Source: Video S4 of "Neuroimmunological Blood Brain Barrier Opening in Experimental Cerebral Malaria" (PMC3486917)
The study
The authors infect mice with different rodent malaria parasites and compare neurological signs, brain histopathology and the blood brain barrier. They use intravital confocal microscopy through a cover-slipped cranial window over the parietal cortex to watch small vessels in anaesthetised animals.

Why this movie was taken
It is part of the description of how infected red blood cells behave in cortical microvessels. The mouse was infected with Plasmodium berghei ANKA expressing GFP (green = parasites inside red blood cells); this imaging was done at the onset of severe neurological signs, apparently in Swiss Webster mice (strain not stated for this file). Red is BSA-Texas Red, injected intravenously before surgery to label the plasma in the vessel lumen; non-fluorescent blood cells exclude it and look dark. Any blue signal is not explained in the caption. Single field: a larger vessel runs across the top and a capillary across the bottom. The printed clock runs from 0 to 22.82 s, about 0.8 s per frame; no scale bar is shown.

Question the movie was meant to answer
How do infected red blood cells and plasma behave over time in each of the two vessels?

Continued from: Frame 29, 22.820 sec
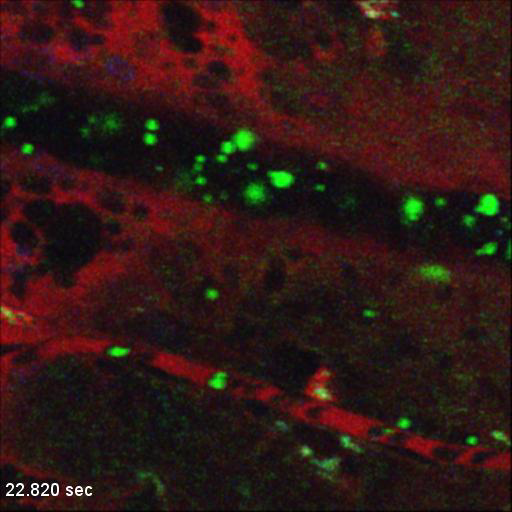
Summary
Cortical vessels normally keep albumin in the blood while deformable red cells travel through them, single file in capillaries. In this mouse with severe malaria, two neighbouring vessels behaved differently from 0 to 22.82 s. The capillary stayed perfused: trains of plasma and dark blood cells were replaced between frames. Infected cells came irregularly, four at 6.52 s, a single sliver at 9.78 s and none at 13.04 s, averaging about two in view, with no evidence of clustering. Bulky infected cells, as at 4.89 and 10.60 s, also left the view. None visibly blocked the stream. Its cells kept a similar slant throughout, probably from motion during the scan, with no consistent change when bulky cells were present. Slowing of single cells cannot be excluded, and flow direction stayed unresolved.

In the larger vessel, infected cells across the lumen kept their positions throughout, with almost no labelled plasma between them. Albumin tracer lay outside the vessel from the first frame and did not increase. The lumen is probably packed with stalled, unlabelled cells, and its wall probably leaked earlier, but neither process was seen starting. Later imaging of deep cortical microvessels in CBA/CaJ mice found narrowed venules but no complete occlusion [PMC4256476], so how common such a stalled vessel is cannot be judged from this field.

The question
The movie answers partly. It is clear for infected cells: those in the larger vessel hold the same positions in every frame, to within a small fraction of a cell, while those in the capillary stream change. Two infected cells beside the capillary also stay fixed; their parasites sit at or just outside the edge of the labelled plasma, so they may not be in its lumen.

For plasma, the capillary is clear: labelled stretches and blood-cell gaps are rearranged in the same frames, so tracer-bearing plasma still circulates there. The larger vessel is less certain. Its lumen shows no tracer above background in most places and its surroundings show much, which fits packed cells and plasma leakage, but a column blocked before the tracer arrived would look similar. Leakage is inferred from a steady pattern, and its timing, source and cause are not shown.

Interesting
1. Dark, rounded structures of varied size stand out in the albumin beside the larger vessel. They could be perivascular leukocytes, neural cell bodies, swollen astrocyte processes or haemorrhaged red cells. Confidence in their identity is low. Leukocyte, astrocyte and red-cell labels in the same field would distinguish these.

2. A stationary structure against the capillary carries tracer and a pale, mixed signal while blood passes. It is possibly a perivascular phagocyte holding leaked albumin; marker-labelled macrophages have been seen outside vessels in this model [PMC4256476]. Autofluorescence or a stagnant vessel stub is possible. Some small bodies in the stream, as at 11.41 and 20.38 s, also carry a mixed signal and may be platelets or leukocytes rather than parasites. Confidence is moderate that the structure is not flowing, low on identity. A macrophage reporter, a platelet label and imaging before tracer injection would test this.

3. Some GFP bodies in the stalled vessel look larger than most in the capillary. Late-stage parasites may be retained, or phagocytes may have eaten several. Confidence is low, because focus and scan motion affect apparent size. Three-dimensional stacks with nuclear and leukocyte labels, compared with parasite stages in circulating blood, would help.

